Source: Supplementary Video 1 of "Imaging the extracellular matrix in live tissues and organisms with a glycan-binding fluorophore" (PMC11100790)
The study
The authors make a small-molecule rhodamine dye, Rhobo6, carrying two boronic acid groups meant to bind reversibly to the diols of sugars (glycans). It is designed to stay outside cells and to become brighter and red-shifted when bound. They test it as a wash-free stain for extracellular matrix, on purified components, cells, tissues and animals.

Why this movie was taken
It is part of the test-tube characterisation of the dye. There are no cells. Purified aggrecan, a matrix proteoglycan, was dried onto a glass-bottom well and incubated overnight with 5 µM Rhobo6 in PBS. The well was then filled with the dye solution, without washing, and sealed against evaporation. Single greyscale panel: Rhobo6 fluorescence by confocal microscopy, brighter where there is more signal. One frame per minute; the printed clock runs from 0 to 580 min. Scale bar 50 µm.

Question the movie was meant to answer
How does the Rhobo6 signal on the aggrecan coating behave when the same field is imaged repeatedly over many hours?

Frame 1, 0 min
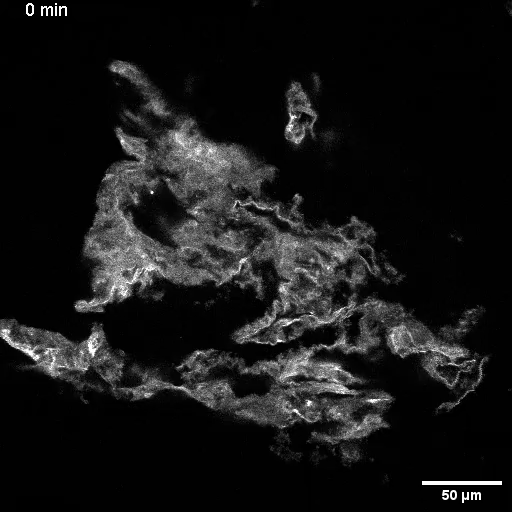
The system is a cell-free patch of aggrecan, the large proteoglycan of cartilage, bathed in a dye that should bind its sugars. Each aggrecan molecule is a core protein bristling with sulfated glycosaminoglycan chains, mainly chondroitin sulfate, which in cartilage hold water and resist compression. Rhobo6's two boronic acids are meant to form reversible boronate esters with sugar diols, so each dye molecule should bind, brighten, let go and return to a dim free state. With no cells to secrete, degrade or remodel matrix, any later change must come from the dye, the coating or the imaging itself. Repeated excitation will test whether the bound signal bleaches away or is sustained, possibly by unbleached dye exchanging in from the sealed reservoir.

After overnight incubation, the aggrecan is already well labelled and probably near binding equilibrium, though one frame cannot show that. Rhobo6 marks torn, folded sheets and a separate fragment, while the unwashed solution around them stays nearly black, as expected if dye both concentrates and brightens on the glycans. Much fainter, lacy material already lies just beneath the lower sheet, probably loose aggrecan aggregates carrying less dye, and one small bright particle sits at the rim of the hole in the upper sheet. Brighter creases and edges probably hold more aggrecan per optical volume, rather than tighter-binding sugars. Dark gaps could be bare glass or material outside the confocal plane.

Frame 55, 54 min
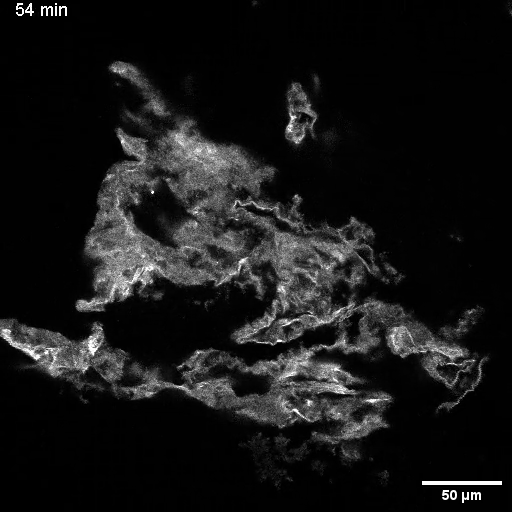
Rhobo6 binding on the aggrecan holds steady through about 54 one-minute scans: the sheets and separate fragment do not fade, and the sheet signal even rises by about 2%. Bleached dye may be leaving the sugars while fresh dye exchanges in from the reservoir, as reversible boronate esters would allow. A light dose too low to bleach much would look the same, so steadiness alone does not prove exchange. The near absence of brightening supports the earlier guess that binding was already close to equilibrium. The coating is not visibly dissolving, but it is not quite still: folds in the lower sheet creep by about 0.4 µm and begin to fill the small openings between them, probably as charged aggrecan chains relax in water.

The faster change is in the faint, flocculent material. A dim clump enters the field at 13 min, travels about 60 µm in the next minute, slows at 15–18 min, and by 20 min has joined the lacy patch already lying beneath the lower sheet, which then widens. Movement that fast for so large a clump points to weak flow in the bath, followed by sticking. These are probably poorly attached aggrecan aggregates already carrying dye; their dimness suggests sparse glycan. New growth is unlikely, since nothing here makes matrix.

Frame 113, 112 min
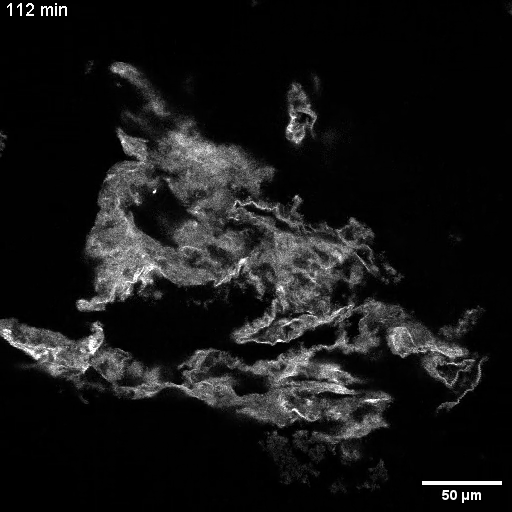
Rhobo6 labelling of the fixed aggrecan remains steady through roughly another 58 scans: the sheets, bright creases and isolated fragment show no fading, and the surrounding solution stays dark. Binding therefore still looks balanced, and free dye is not visibly brightening away from the glycans. Exchange of bleached for fresh dye remains a good explanation, but a light dose too low to bleach much also still fits.

The lower sheet keeps refolding slowly while it stays anchored: its left part bows to open a small notch along the lower margin, lobes fill the openings above, and a bright curved crease sharpens on the right. The upper sheet near the hole barely moves, so stage drift does not explain this; hydrated, charged aggrecan relaxing is a good guess, although local focus could contribute.

The loose material is more mobile. A large faint clump appears at the upper edge of the field at 79 min, stays to 86 min and is gone by 87 min, while another sits at the left edge from 93 min onward. The flocculent patch below the lower sheet rearranges and spreads, so it is only weakly held. These are probably suspended aggrecan aggregates carried by slow flow, although dye precipitate cannot be excluded.

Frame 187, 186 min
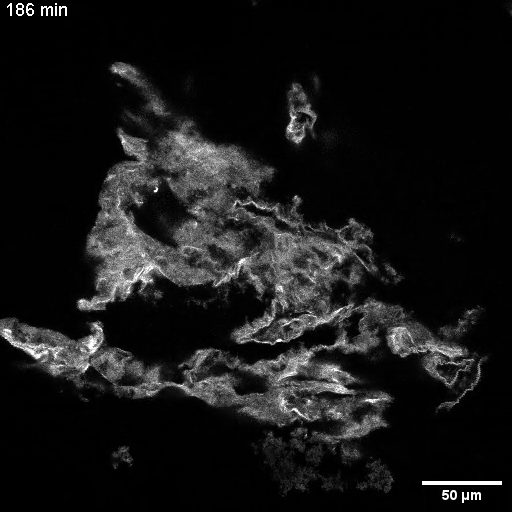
Rhobo6 binding on the anchored aggrecan stays balanced through about 74 more scans, roughly three hours in total. The sheets and isolated fragment show no fading, and the solution between them stays dark. Each further scan without loss makes replacement of bleached dye from the reservoir more plausible, but a dose too gentle to bleach still fits. The lower sheet goes on refolding, with lobes closing its left-hand openings and the bright curved crease at its right now well formed.

Loose material continues to turn over and to accumulate. A clump beside the upper sheet is present at 113 min for a single scan, and the one at the left edge has gone by 118 min, so both were passing through. A speck appears on the open area below the left part of the lower sheet at 149 min, stays small through 170 min, and is a larger, lobed cluster by about 172–174 min that is still there at 186 min. Because the fixed sheets keep their focus, focal drift is unlikely; an aggregate probably captured others, or settled further into the optical section. The flocculent patch under the lower sheet covers roughly half as much area again as at 112 min and grows somewhat brighter, as expected if suspended aggregates keep sticking to it.

At the rim of the hole in the upper sheet, the small bright particle lengthens into a hook by about 149 min, a local change whose material is unknown.

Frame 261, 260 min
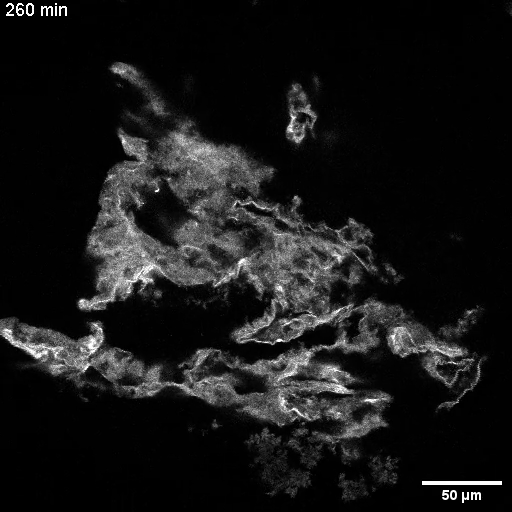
Rhobo6 binding on the anchored aggrecan remains balanced past four hours: the sheets and isolated fragment show no loss beyond frame-to-frame flicker, while the solution stays dark. Replacement of bleached dye from the reservoir remains the favoured explanation, but without a bleaching test or dye-free bath, low photobleaching still fits. The coating is neither dissolving nor peeling, and the lower sheet's refolding goes on more slowly than at first, as a relaxing material would.

The loose material changes most. The lobed cluster below the left part of the lower sheet shrinks by 211 min, is a trace by 223 min and has gone by 229 min; it was held only briefly, then probably drifted away or out of the optical section. A clump near the upper sheet's side of the field likewise passes through at 196–211 min, and another appears for one scan at 243 min. From about 232 min small specks collect just left of the flocculent patch, while a piece at the patch's right moves away from the main mass and meets the right-hand cluster by 260 min, as expected for weakly cohering aggregates reshuffled by slow flow.

At the left rim of the hole in the upper sheet, fine bright points begin to project into the opening, so that edge is collecting or unfolding material too.

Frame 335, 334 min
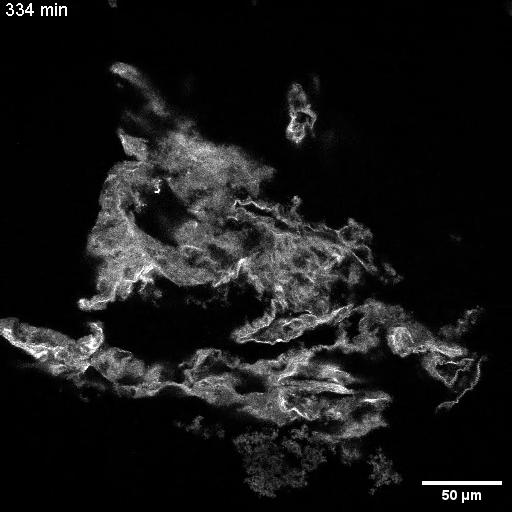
Rhobo6 binding on the anchored aggrecan remains balanced past five and a half hours: the sheets and isolated fragment show no loss after about 74 more scans, and the solution stays dark. This adds to the case for dye replacement from the reservoir, though low photobleaching still fits.

The loose aggregates keep rearranging. The main flocculent mass broadens to the left and becomes brighter, while the cluster to its right loses its nearer piece, which sinks away from the lower sheet from about 315 min and has gone by about 330 min, leaving one clump by 334 min. The specks to the left become a looser, larger group. Large clumps also cross the field within a scan or so, as beside the right-hand cluster at 323 min. Slow flow and weak sticking are probably redistributing material, with net capture from suspension; without cells, this is not matrix synthesis.

The hooked bright particle at the rim of the hole in the upper sheet lengthens further between 309 and 334 min and gains granular material above it. At the hole's left rim a small spiky, branched tuft now stands into the opening. Either could be an aggregate collecting material, a loose strand turning into the optical section, or dye precipitate. The neighbouring sheet does not brighten with them, so the change is local.

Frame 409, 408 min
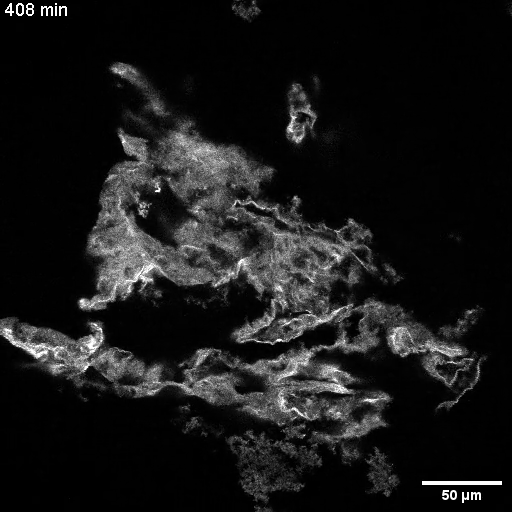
Rhobo6 binding on the anchored aggrecan stays balanced to 408 min: after about 74 more scans, the sheets and isolated fragment show no fading, and the solution stays dark. The result still favours bleached dye being replaced from the reservoir, without excluding low photobleaching.

The loose aggregates keep exchanging material. The clump right of the main flocculent mass fills out again. At about 371 min material arriving from below bridges to the main mass and stays as a downward lobe. Another clump passes beside the upper sheet at 400 min, and one sits at the upper edge from 401 to 408 min. Such gains and losses fit weak sticking and slow flow, probably of dye-carrying aggrecan.

At the left rim of the hole in the upper sheet, the spiky tuft fills out from about 360 min and is a bright granular cluster by about 391–396 min, still there at 408 min. It enlarges where it is already attached, so it is probably capturing aggregates onto an existing seed, though dye precipitate is possible. The curled particle nearby keeps its length, with granular material above it, so its earlier lengthening has been sustained.

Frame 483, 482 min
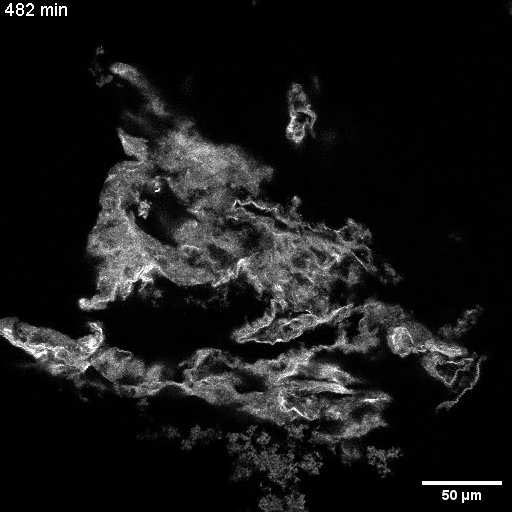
Rhobo6 binding on the anchored aggrecan stays balanced past eight hours: after about 74 more scans, the sheets and isolated fragment show no fading, and the solution stays dark. The refolding of the lower sheet has almost stopped. The coating and its dye therefore look stable, and the unresolved choice between dye replacement and low photobleaching is unchanged.

The loose aggregates become more broken up, without losing area overall. The main flocculent mass opens into smaller, brighter clusters with dark gaps, most clearly by 482 min, and its downward lobe now looks nearly separate. Specks to its left extend into a sparse row, while the clump to its right loses its lower part and spreads sideways at about 472–476 min. Weak contacts are probably being pulled apart and remade by slow flow, though parts leaving the optical section would also open gaps. Flow is seen directly at 439–442 min, when a large clump enters beside the upper sheet, covers about 60 µm in one minute, slows and is gone by 445 min. The clump at the upper edge has gone by 414 min, and another gathers beside the upper sheet's tip from 457 min.

The granular cluster at the hole's rim stays put throughout, which supports capture there.

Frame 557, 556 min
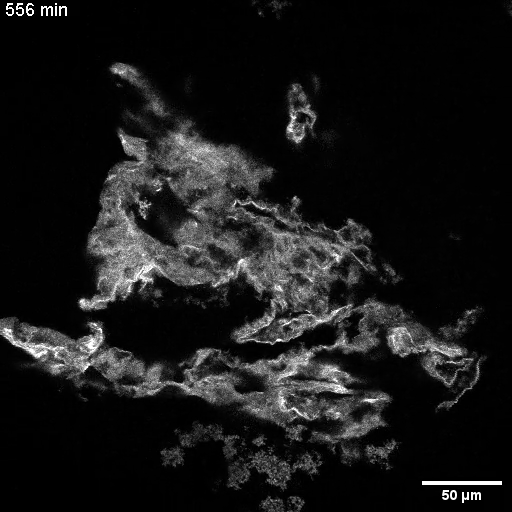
Rhobo6 binding on the anchored aggrecan stays balanced past nine hours: after about 74 more scans, the sheets and isolated fragment show no loss, and the solution stays dark. Over more than 550 scans the sheet signal has risen by about 5% rather than fallen. Sustained labelling fits bleached dye being replaced from the reservoir, but low photobleaching is still not excluded.

The loose aggregates now gather as well as separate. The sparse row left of the main flocculent mass thickens and grows a downward branch at about 494–507 min, and a small clump lying farther left joins it by about 511 min. The left end is dense at 513–519 min with a shorter branch still attached; by 531 min its upper part has gone, leaving an arch that ends in a compact lower clump. The main mass meanwhile opens into rounded clusters, so weak sticking probably competes with slow flow, although movement through the optical section contributes.

The clump beside the upper sheet's tip has gone by 525 min, showing only temporary attachment, while another appears at the upper edge from 527 min. The granular cluster at the hole's rim remains, but the curled particle nearby shortens to a bar by 556 min as granular material gathers above it.

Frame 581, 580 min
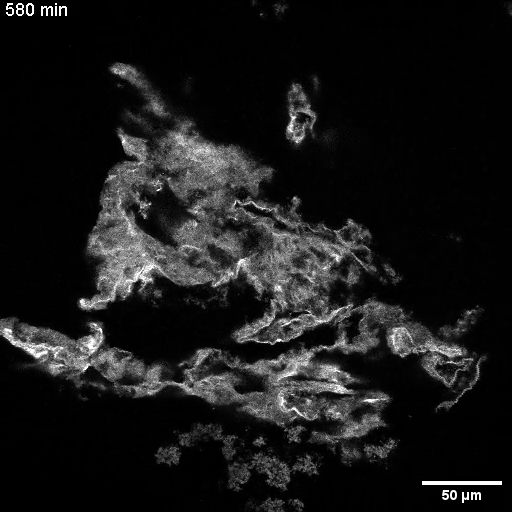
Rhobo6 binding on the anchored aggrecan is still balanced at 580 min, when the recording ends: the sheets and isolated fragment show no fading after about 580 scans, and the solution stays dark. Over nearly ten hours the sheet signal has crept up by only about 7%, including a step of about 1.5% in the last four scans that the sheets and fragment share and that is probably optical. The labelling therefore does not run down under repeated imaging and accumulates very little. That is what a reversible dye replenished from a sealed, unwashed reservoir should do, but without a fixed-dye or dye-free comparison, exchange remains an inference and low photobleaching is still possible.

The loose aggregates change only modestly. The rounded clusters below the lower sheet largely hold their arrangement, with the leftmost clump edging outward and the bottom one extending leftward. A separate clump to their right is visible only from about 573 to 577 min, so some suspended material, probably dye-carrying aggrecan, crosses the optical section within minutes. The granular cluster at the hole's rim remains attached.

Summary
Aggrecan, a glycosaminoglycan-rich cartilage proteoglycan, holds Rhobo6 on its sugars, probably through reversible boronate esters, while the unwashed solution stays dark. The dried sheets and isolated fragment are already labelled at 0 min and never fade: the sheet signal is about 5% higher at 556 min and about 7% higher at 580 min. Bleached dye may be replaced by fresh dye from the sealed reservoir.

The sheets stay anchored but are not quite still. The lower sheet refolds and opens a small notch, shifting by up to about 2 µm. The movement is fastest in the first two hours, slows over the next several, and has nearly stopped after about 400 min. Slow relaxation of hydrated aggrecan could explain this; local focus change is less likely because nearby parts hardly move.

Loose, dye-carrying material is much less stable. Faint patches lie under the lower sheet from the start, a travelling clump joins them at 20 min, and the area they cover grows from roughly 500 to 2,700 µm² by 408 min. They break into brighter, rounded clusters from about 450 min. A spiky tuft at the hole's rim becomes a granular cluster by about 396 min and stays. With no cells present, this is physical redistribution, not matrix synthesis.

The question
The Rhobo6 signal on the anchored aggrecan is sustained through about 580 one-minute scans. No part of the coating fades; sheet signal creeps up by about 2% in the first hour and only slowly after that. The last 1.5% arrives in the final four scans in sheets and fragment together, so it is probably optical. The surrounding solution remains dark. The movie answers the question clearly, with the reservation that these are display values, in which about 2% of sheet pixels are saturated.

It answers the reason for the stability only partly. Dye exchange fits, and in other systems labels that unbind and are replaced from the bath do escape the bleaching seen with covalent labels [PMC6972974]. Little bleaching at this light dose fits equally well. Bleaching a spot and following its recovery, or imaging a covalently attached dye at the same dose, would separate them.

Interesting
The loose aggregates cover over five times more area by 408 min than at 0 min and become nearly twice as bright, while the sheets brighten by only a few percent. So the gain is probably more material per optical volume, not more dye per glycan. Some clumps arrive from outside the field at about 60 µm per minute, which points to flow, and none is seen tearing off the sheets here. Rhobo6's two boronic acids might even bridge chains. I am confident of the accumulation within this optical section, but not of its source, its composition or bridging. Image stacks, a protein-tagged aggrecan without Rhobo6, and a dye with one boronic acid would test this.

The refolding of the lower sheet slows steadily, with a time constant of roughly 200 min. Aggrecan is known to swell in water as its sulfated chains hydrate [PMC4648834], so dried sheets may still be relaxing after the overnight soak. Confidence is moderate for the movement and low for the cause. Stacks at different salt concentrations would test it.

At the hole's rim, a bright particle grows into a hook by about 149 min, lengthens again by 334 min and shortens late, while the granular cluster enlarges in place from an attached tuft between about 360 and 396 min. The rim may trap aggregates, or dye may precipitate there. Capture onto a seed seems likely; composition is unknown. Chondroitinase and sugar competition, alongside aggrecan antibody staining, could distinguish them.

